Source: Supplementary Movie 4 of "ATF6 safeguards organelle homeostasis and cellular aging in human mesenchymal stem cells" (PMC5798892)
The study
The authors derive human mesenchymal stem cells (hMSCs) from H9 human embryonic stem cells, with or without ATF6, a membrane-bound sensor of endoplasmic reticulum (ER) stress. They compare the cells' growth, organelles and gene expression, and use shRNA to lower individual genes, including FOS, which encodes a subunit of the AP-1 transcription factor.

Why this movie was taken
It is the FOS-shRNA half of a pair; Supplementary Movie 3 is the mock-transduced control. The living hMSC has normal ATF6 (ATF6+/+), was transduced with sh-FOS, and was transiently transfected with KDEL-mCherry, which marks the ER (shown in grey). Imaging is TIRF structured-illumination microscopy, which excites only about the lowest 100 nm of the cell above the coverslip, at 37 °C and 5% CO2. Single panel, 100 frames at 1 frame per second; the printed clock runs from 0 to 99 s. Scale bar 3 µm. No label in the frames gives the genotype or treatment; these come from the caption.

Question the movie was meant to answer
What do the shape and arrangement of the ER look like in an hMSC given FOS shRNA, and how do they behave over time?

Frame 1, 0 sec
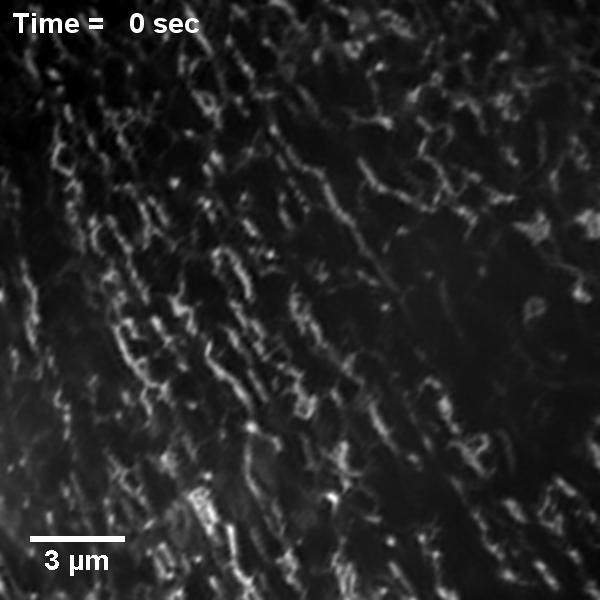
The ER of a human mesenchymal stem cell is one continuous membrane system of sheets and tubules, where secreted and membrane proteins fold. KDEL-mCherry sits in its lumen, so signal shows where ER lumen lies within about 100 nm of the coverslip. In other cells, reticulon-family proteins curve the tubules, atlastins fuse them at three-way junctions, and microtubule motors pull and slide them, so the network remodels within seconds. ATF6 is made in this membrane and, under stress, is released to activate folding genes. Here ATF6 is intact and FOS has been targeted by shRNA, so the movie probes whether ER form and motion depend on this AP-1 subunit.

At the start, the basal ER is a patchy set of short tubules and small clumps rather than an even polygonal mesh. Many tubules run roughly parallel, probably along microtubules on the cell's long axis, while one neighbouring region holds a more branched network with junctions. A few dense patches, one finely perforated, may be small sheets or tightly packed tubules, and a nearby area is almost free of ER. The breaks need not mean fragmentation, since tubules that rise above the illuminated layer vanish. One frame cannot show dynamics or attribute this pattern to FOS loss without the control.

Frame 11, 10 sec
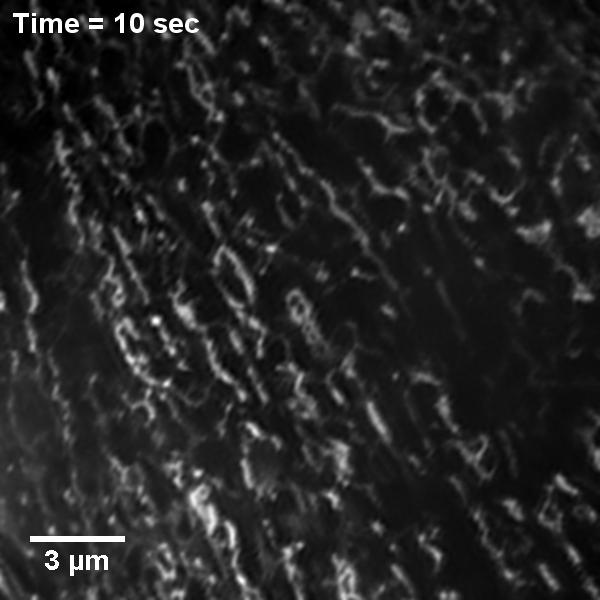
The ER stays mobile with FOS targeted: within ten seconds it rebuilds local loops and links while keeping its overall layout. The long parallel tubules mostly hold their course, probably because they are anchored along microtubules or at adhesion-rich sites, whereas the shorter pieces between them change. A hairpin-shaped tubule among the parallel strands closes into an elongated loop over the second half of the interval, and a ring takes shape in the branched network, both consistent with tubules meeting and fusing, which atlastin does in other cells. Elsewhere, a tubule bounds a faint, evenly lit patch that is present from the start and is probably a small, thin sheet; the tubule loses its lower stretch by 10 s while the patch stays lit. Another tubule beside the ER-poor area shortens, through retraction or by lifting out of the illuminated layer.

The dense perforated patch rearranges into loops and a hooked tubule, which favours packed tubules or a perforated sheet over a solid one. The ER-poor area remains sparse. Whether this remodelling is faster or slower than normal needs the control.

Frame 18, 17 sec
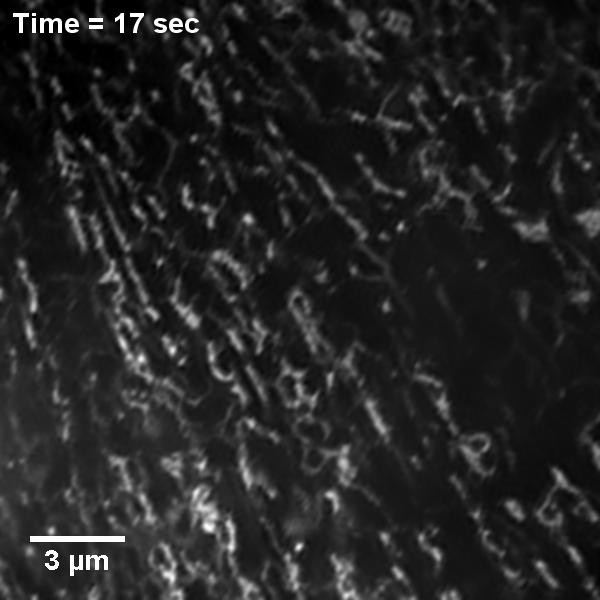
Loops in this ER form and come apart within seconds, while the long parallel tubules persist as a scaffold. Beside those strands, a small ring below a kinked tubule, present from the start and blurred at 10 s, is sharp again by 11 s. At 15 s two wider rings appear beneath it, making a beaded chain that already reaches a neighbouring dense cluster. Tubules probably extended and fused there, although existing membrane settling into the illuminated layer would look similar.

Loss happens in parallel. The elongated loop that had recently closed shortens by 14 s and is only an arch by 17 s, and the ring in the branched network breaks into pieces, so neither closure was lasting. The faint patch, probably a thin sheet, loses its lumen signal at 13–14 s and regains it along its lower edge by 15 s. A thin side branch stands out from a tubule near the broken ring by 15 s and is still there at 17 s, consistent with tubule outgrowth from a new junction. Among the parallel strands, straight tubules become longer and more continuous, as expected if they follow microtubules. FOS targeting has therefore not frozen the network.

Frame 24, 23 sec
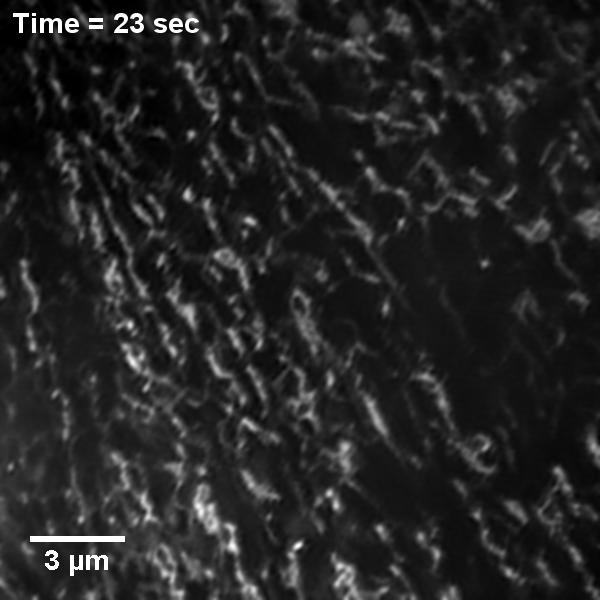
This ER keeps its parallel scaffold but rewires the short tubules beside it, gaining some connections while losing others. Below one set of strands, a tangled patch opens by 18 s into a polygon with radiating arms, clearest at 20 s. From 20–21 s, tubule segments appear beneath it and nearly bridge the gap to the next cluster by 23 s. This fits tubules extending and fusing, although membrane settling into the illuminated layer remains possible.

The beaded chain of rings shrinks over the same seconds: the middle ring compacts at 20–21 s, and the lowest opens into a V-shaped arch at 20 s, recloses briefly at 22 s and is mostly gone by 23 s, so that bridge was short-lived. The thin side branch is lost at 19 s, while a small ring closes on the opposite side of the same tubule, where a faint arm had been hanging. The ring is therefore not the branch folded back; a separate tubule probably looped round and fused there. By 23 s it has pulled open into a kinked strand. In the branched network, pieces rejoin as a zigzag tubule, while the long tubule bordering the ER-poor area persists, consistent with stable anchorage, perhaps to a microtubule.

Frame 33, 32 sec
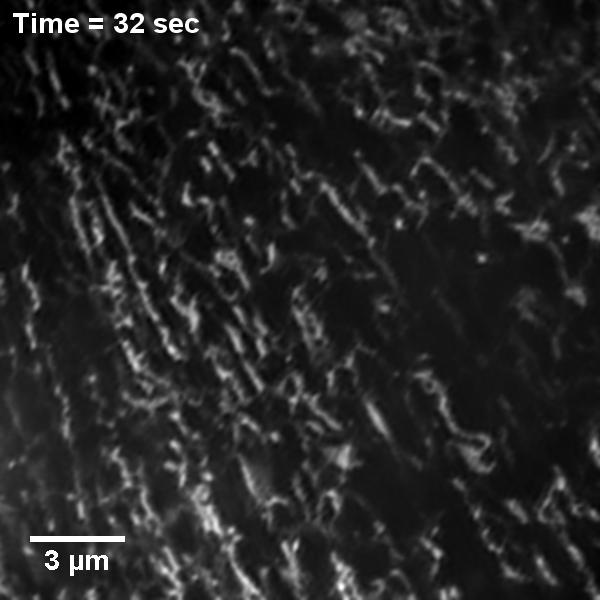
A small ER sheet is broadening again along a tubular edge, at the site whose faint lumen signal came and went earlier. Lumen signal persists as a low wedge through 24–28 s, while the short dense piece beside it becomes a curved tubule linked to the hooked tubule above it by 27–28 s. From 29 s that tubule is straight and bright, and the signal spreads beside it as a wider wedge that persists to 32 s. This fits membrane spreading from a curved edge, which reticulon-family proteins stabilise in other cells (PMC5021524), although a sheet settling into the illuminated layer would look the same.

Nearby, the tangled patch compacts at about 26 s, then loosens into a ring and a separate zigzag tubule by 32 s, while an arch below it closes almost into a ring. Tubule sliding and fusion could explain both. One parallel strand joins with aligned pieces into a nearly continuous tubule about 6 µm long, supporting growth along a shared track. The long tubule bordering the ER-poor area loses signal at its upper end, so even the scaffold is not fixed.

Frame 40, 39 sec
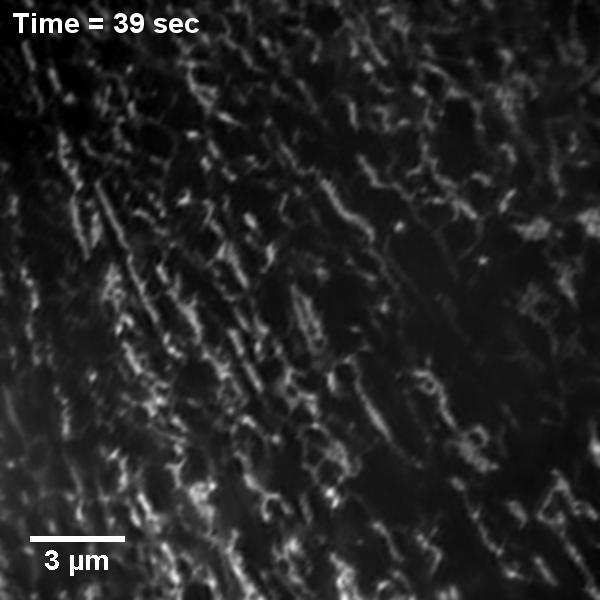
The ER sheet beside the hooked tubule empties again and gives way to tubules. The wedge of lumen signal keeps its brighter edge to 36 s, shrinks toward its lower end at 37–38 s, and by 39 s is largely replaced by a bent tubule running into a hook. Membrane probably drained into neighbouring tubules, although the sheet could have lifted out of the illuminated layer. Beside it, the compact triangular patch opens progressively into adjoining loops, the opposite of sheet formation and consistent with clustered membrane being pulled apart.

Tubules link up elsewhere. The short rod bordering the ER-poor area becomes part of a longer tubule reaching the arch above it, the hook farther along that border closes into a ring, and the branched network outlines a larger polygon. Thin, faint tubules curve into the upper ER-poor area by 38–39 s, probably new outgrowths. The long parallel strand, meanwhile, breaks near its lower end, so its continuity was temporary even though its course persists.

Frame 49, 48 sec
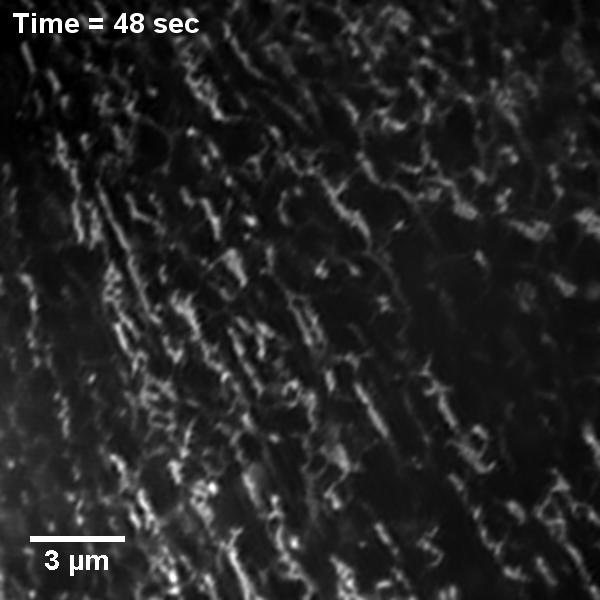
The small sheet beside the hooked tubule appears again, so the earlier loss looks reversible rather than final. The bent tubule parts from its hook by 40 s and straightens by 42 s. Faint lumen signal then spreads beside it from about 44 s, bounded by the same bright edge, and remains at 48 s. Membrane may be flowing between sheet and tubules at a favoured site, though repeated settling and lifting through the illuminated layer would look similar.

A second dense patch, probably another small sheet or packed tubules, thickens by 44 s among the upper parallel tubules, directly above a loop that is already there and stays. Elsewhere membrane unpacks: a compact cluster opens from 42 s into a fine mesh and then small loops, and the bright-tipped triangular patch becomes looped by 48 s. Between the strands, a thin tubule lengthens downward from a junction over 45–48 s, consistent with outgrowth. The curved tubules in the upper ER-poor area are lost, but a straighter thin tubule extends from a bright spot at its margin from about 45 s and is still there at 48 s, so this area keeps being probed. Most parallel strands hold their course.

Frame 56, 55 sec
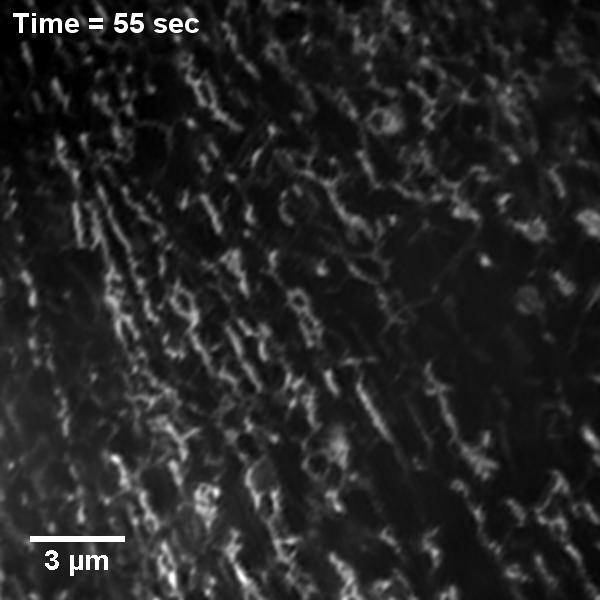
Tubules are closing into small rings at several sites, so this ER keeps making junctions while its parallel scaffold holds. A dense patch among the strands opens into a ring by 54–55 s, and two closely paired tubules gain a ring at one end from 52 s, as if bridged across. A ring with a diffuse border becomes clear in the branched network at 52 s and persists. Sliding and fusion of tubules, or holes opening in small sheets, could produce these forms. A loop beside another dense patch keeps its dark centre throughout, so not every ring is short-lived.

The recurrent sheet narrows by 50–52 s, then broadens again; by 55 s its faint lumen signal is enclosed by a brighter rim, strengthening the case for a flat sheet with curved edges.

Loss continues: the ring bordering the ER-poor area collapses into a branched clump. That area's upper margin is rewired into a polygon and a star-shaped junction, from which a thin tubule reaches across at 54–55 s, probably new outgrowth or membrane entering the illuminated layer.

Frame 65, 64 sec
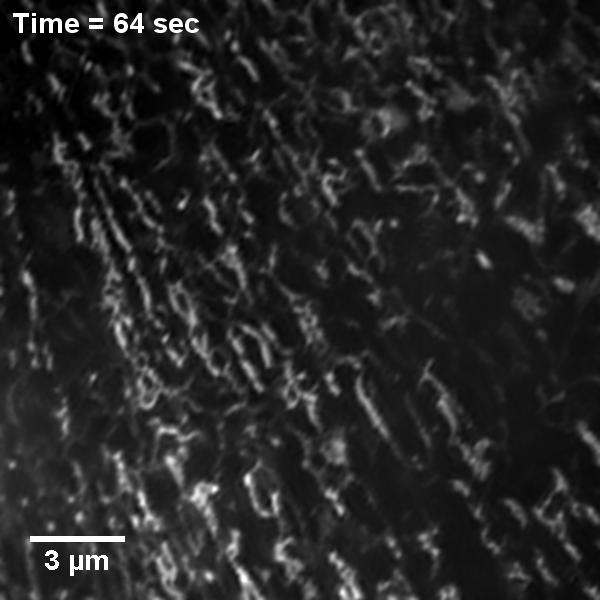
The recurrent ER sheet gains a tubular loop at its lower end rather than disappearing. Its faint lumen signal and bright rim are clear to 56 s. At 57–62 s the signal dims and looks uneven, but it stays above that of the neighbouring ER-free cytoplasm and recovers by 63–64 s. Below it, two short parallel tubules with a dark gap between them, already present at 55 s, join at their lower ends by about 61–62 s. The result at 64 s is one elongated frame, with weak fill in its upper half and an open tubular loop in its lower half. Membrane may have thinned or opened small pores while the curved rim survived, as sheets do in other cells (PMC6314542), or the interior may have arched slightly upward.

Nearby, two parallel tubules become bridged at their upper ends into a hairpin, probably by fusion, and a tangled patch opens into a polygon at 58 s, then tightens into a small ring. The loop beside the dense patch keeps its dark centre, whereas the ring capping the paired tubules opens at about 60 s and is lost. In the branched network, a patch fills evenly at 63–64 s, probably as a second small sheet. The thin tubule crossing the ER-poor area holds until 62 s and is interrupted at 63–64 s, through retraction or by lifting away. Most long strands keep their course.

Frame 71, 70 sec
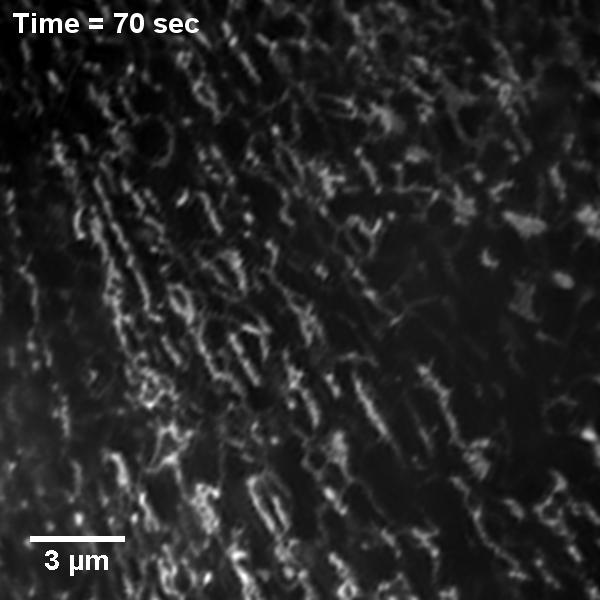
The ER is now joining clusters into polygons and consolidating small sheets, while the parallel scaffold stays put. Between the strands and the lower clusters, the zigzag tubule and the triangular patch beneath it connect from 67 s and enclose a dark triangle with radiating arms by 69–70 s, probably as tubules slide together and fuse. The frame of the recurrent sheet lengthens along the strand axis from 66 s, with a bright tubule lying inside its fainter outer limb by 70 s. Lumen signal persists between its upper limbs, so the sheet is still there while its lower, tubular part is drawn out, perhaps along a track.

In the branched network, the second small sheet, just under 1 µm across, takes on concave edges by 69–70 s with a tubule running from a corner, as expected of a flat sheet under pull. Beside the ER-poor area, a patch becomes broader and more evenly filled by 69–70 s, fitting sheet expansion or closer apposition to the coverslip. The diffuse-bordered ring opens on one side at 69–70 s. A thin tubule crosses the ER-poor area again from 65 s, leaving the same junction as before, so its interruption lasted only about two seconds. Separate pieces along the lower border join into one long tubule, whereas the polygon above that area loses its upper edge and the neighbouring hairpin becomes kinked.

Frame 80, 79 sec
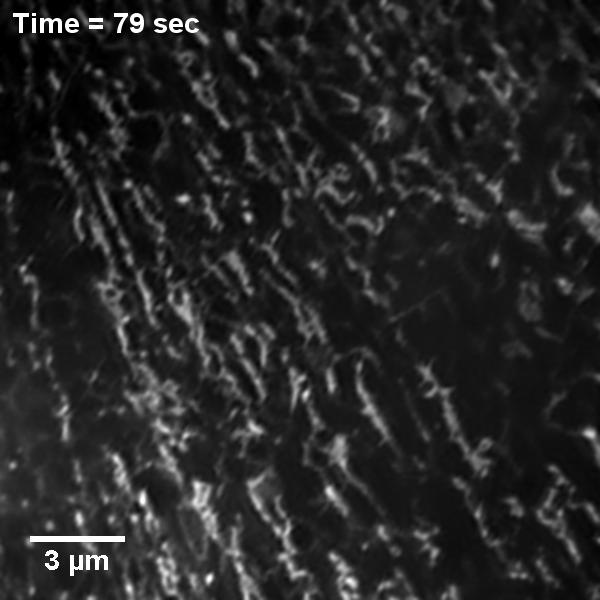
The recurrent ER sheet fills more strongly while its lower limbs remain tubular. Lumen signal between the upper limbs of the elongated frame rises from about 70–72 s and spreads to a wedge, still bounded by a bright edge at 79 s. Membrane probably passes back and forth between sheet and tubules within one persistent frame, although the interior could instead be settling closer to the coverslip. The second small sheet in the branched network keeps its concave outline to about 78 s, so small sheets here can last many seconds.

The polygon beside the recurrent sheet is short-lived: its dark triangle collapses into a branched tangle by 72–74 s and then a zigzag along the strand axis. In the gap between them, fine tubules rearrange through a ring at about 73 s into a brighter star-shaped junction by 78–79 s, consistent with tubules sliding and fusing.

The hairpin's cap becomes scalloped by 78 s, while in the branched network tubules outline a new, incomplete polygon and a dense cluster uncurls into hooks. The thin tubule crossing the ER-poor area stays and straightens to about 2 µm by 78–79 s, as a tubule under tension would. The parallel strands hold their course, so remodelling remains concentrated between them.

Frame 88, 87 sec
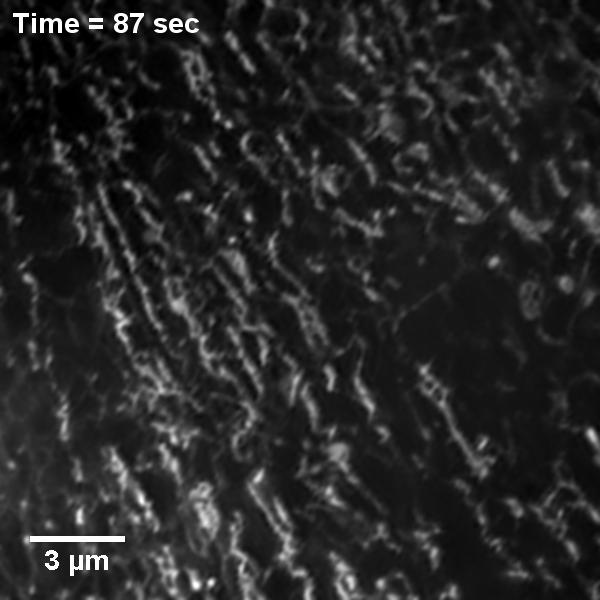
The recurrent ER sheet empties while its frame survives. Its lumen signal shrinks from 82 s and is nearly gone by 84 s, but the bright edge and lower limbs persist to 87 s, supporting exchange between sheet and tubules at a stable site, though upward arching of the interior remains possible.

The star-shaped junction beside it proves transient: it narrows into a chain by 82–83 s, loops at 84 s, then joins the lower end of a parallel strand as a long hooked tubule by 86–87 s, probably by sliding and fusion. The hairpin's scalloped cap flattens into a crossbar, and a dense patch opens a small ring from about 83 s that lasts.

In the branched network, the incomplete polygon contracts to a small ring and the hooks compact into a patch. The thin tubule crossing the ER-poor area holds its place and its length of about 2 µm, so outgrowth there can be stabilised, perhaps by attachment at its far tip, where a fainter tubule meets it.

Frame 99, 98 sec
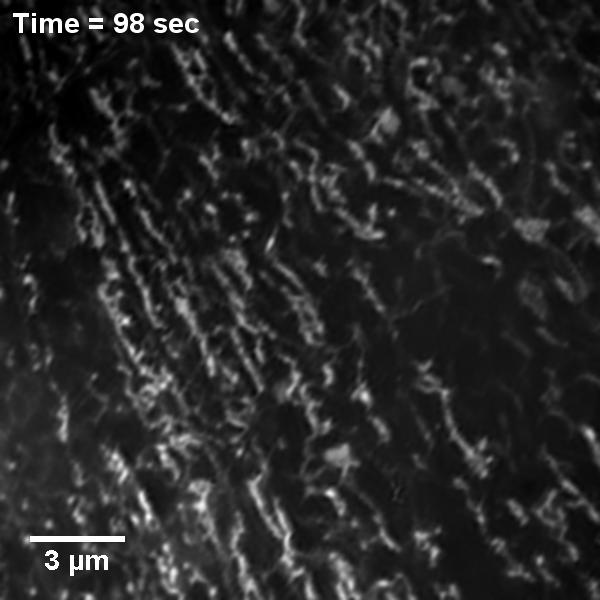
The ER moves membrane between sheets and tubules in both directions here, while most parallel strands hold their course. The recurrent sheet starts to refill: a faint wedge of lumen signal returns beside its straight bright edge at 89–91 s, is bounded by a second thin tubule at about 95 s, and remains, smaller, at 98 s. This again favours a reused site, though its interior may only be settling toward the coverslip. Nearby, a diffuse patch becomes an evenly filled, sharp-cornered sheet by 96–98 s, with tubules leaving its corners and one reaching a strand above. A dense patch among the lower clusters does the reverse, narrowing to a small cap with a trailing tubule, as if membrane were drawn out of it.

The hooked tubule separates from its strand by 89–91 s and breaks into small curls, so that link was brief. The tubule crossing the ER-poor area instead persists to 98 s, gaining a short arm at its tip, while another thin tubule arches in from the upper margin by 98 s; this area is therefore sparse but not closed to ER. FOS targeting leaves a mobile ER; whether its form or pace is altered needs the control.

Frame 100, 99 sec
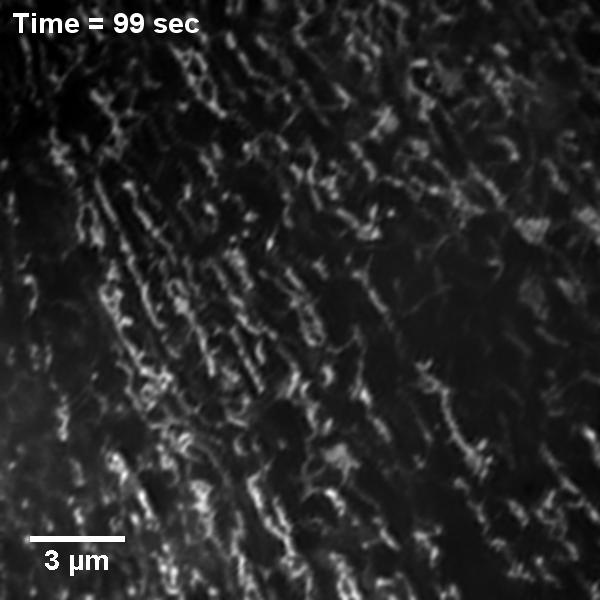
Over this last second the ER keeps its architecture and changes only in its short connections, so the parallel strands again act as the stable frame. The recurrent sheet still shows a faint, narrow wedge of lumen signal beside its bright edge, leaving its refilling incomplete. The sharp-cornered sheet nearby stays filled, but its outline becomes more irregular while its corner tubules remain, as expected if tubules pull on a pliable sheet.

Below the strands, the small curls separate further into an open hook and a crescent, and a thin tubule between the hairpin's lower end and a neighbouring tubule becomes clearer. Sliding or outgrowth could explain these changes, but so could small shifts in membrane height, and one second cannot show that they last. The movie ends with a mobile ER after FOS targeting; it does not by itself show what FOS contributes.

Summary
The ER is one lumen-filled membrane system of tubules and sheets; KDEL-mCherry reports the part near the coverslip. In this FOS-shRNA hMSC, roughly parallel tubules, probably held along microtubules or anchored near adhesions, keep their general course from 0 to 99 s, though individual strands assemble from shorter pieces, break and rejoin. Between them, short tubules rewire within seconds: rings chain together by 15–17 s and are mostly lost by 23 s, polygons open and collapse (67–74 s), and a hooked tubule joins a strand by 86–87 s, then separates by 89–91 s. In other cells, motor-driven sliding and atlastin-mediated fusion produce such changes.

Small sheets also come and go. One site is already faintly filled at 0 s, empties at 13–14 s, holds a wedge from 15 s that is broadest at 30–36 s, is nearly empty at 40–42 s, refills by 44 s, dims without emptying at 57–62 s while a tubular loop closes below it, brightens from 70 s, empties by 84 s and partly refills from about 90 s. A second sheet in the branched network lasts from 63 to about 78 s. One area stays ER-poor, crossed only by thin tubules, some brief and one lasting. Membrane moving vertically could mimic some gains and losses.

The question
The movie answers the question partly. It shows the basal ER as a patchy, mostly tubular network: aligned strands on one side, a more branched region on the other, and scattered small sheets or dense clusters (0, 23, 55, 79 and 99 s). The strands largely persist, while rings, junctions and small sheets change over seconds; 36–44 s and 79–87 s show sheet loss and return best. The paper's mock-transduced movie (Supplementary Movie 3) shows a finer, fuller mesh, with about twice as many junctions per length of tubule and less common alignment, and a broadly similar loss of pattern over 5–10 s. That direction fits a sparser, more aligned basal ER after FOS shRNA, but it compares one cell with one cell, and the mock cell is imaged more sharply. Apparent breaks may be tubules leaving the illuminated layer, so fragmentation cannot be claimed. Without more cells and a measure of knockdown, the movies cannot show that FOS loss caused the difference, or whether the ER was stressed.

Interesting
First, the same site repeatedly fills and empties beside a tubular edge. This could be a preferred sheet-forming site with curvature-stabilised edges; in other cells reticulons mark sheet edges (PMC5021524) and the rims of small pores within sheets (PMC6314542). I am moderately sure the site is reused, less sure that membrane flows. Imaging a membrane ER marker and a reticulon or CLIMP63 in 3D would separate flow from vertical movement.

Second, two compact patches beside the ER-poor area keep their place from 0 to 99 s, although one changes shape and both often look finely perforated, while nearby tubules rewire. They could be ER–plasma membrane contacts. Their persistence is clear, their identity a guess; co-imaging E-Syt1 or the MAPPER reporter would test it.

Third, the ER-poor area stays nearly empty, yet thin tubules enter it. Some last seconds (38–48 s), but one leaving a marginal junction is visible at 54–62 s, interrupted for about two seconds, and present from 65 s to the end, reaching about 2 µm. The area may lack most tracks or anchors, or the ER may simply lie higher there. I am sure of the sparseness, unsure of the cause. Microtubule, adhesion and plasma-membrane labels, plus brief nocodazole treatment, would distinguish these in sh-FOS and control cells.

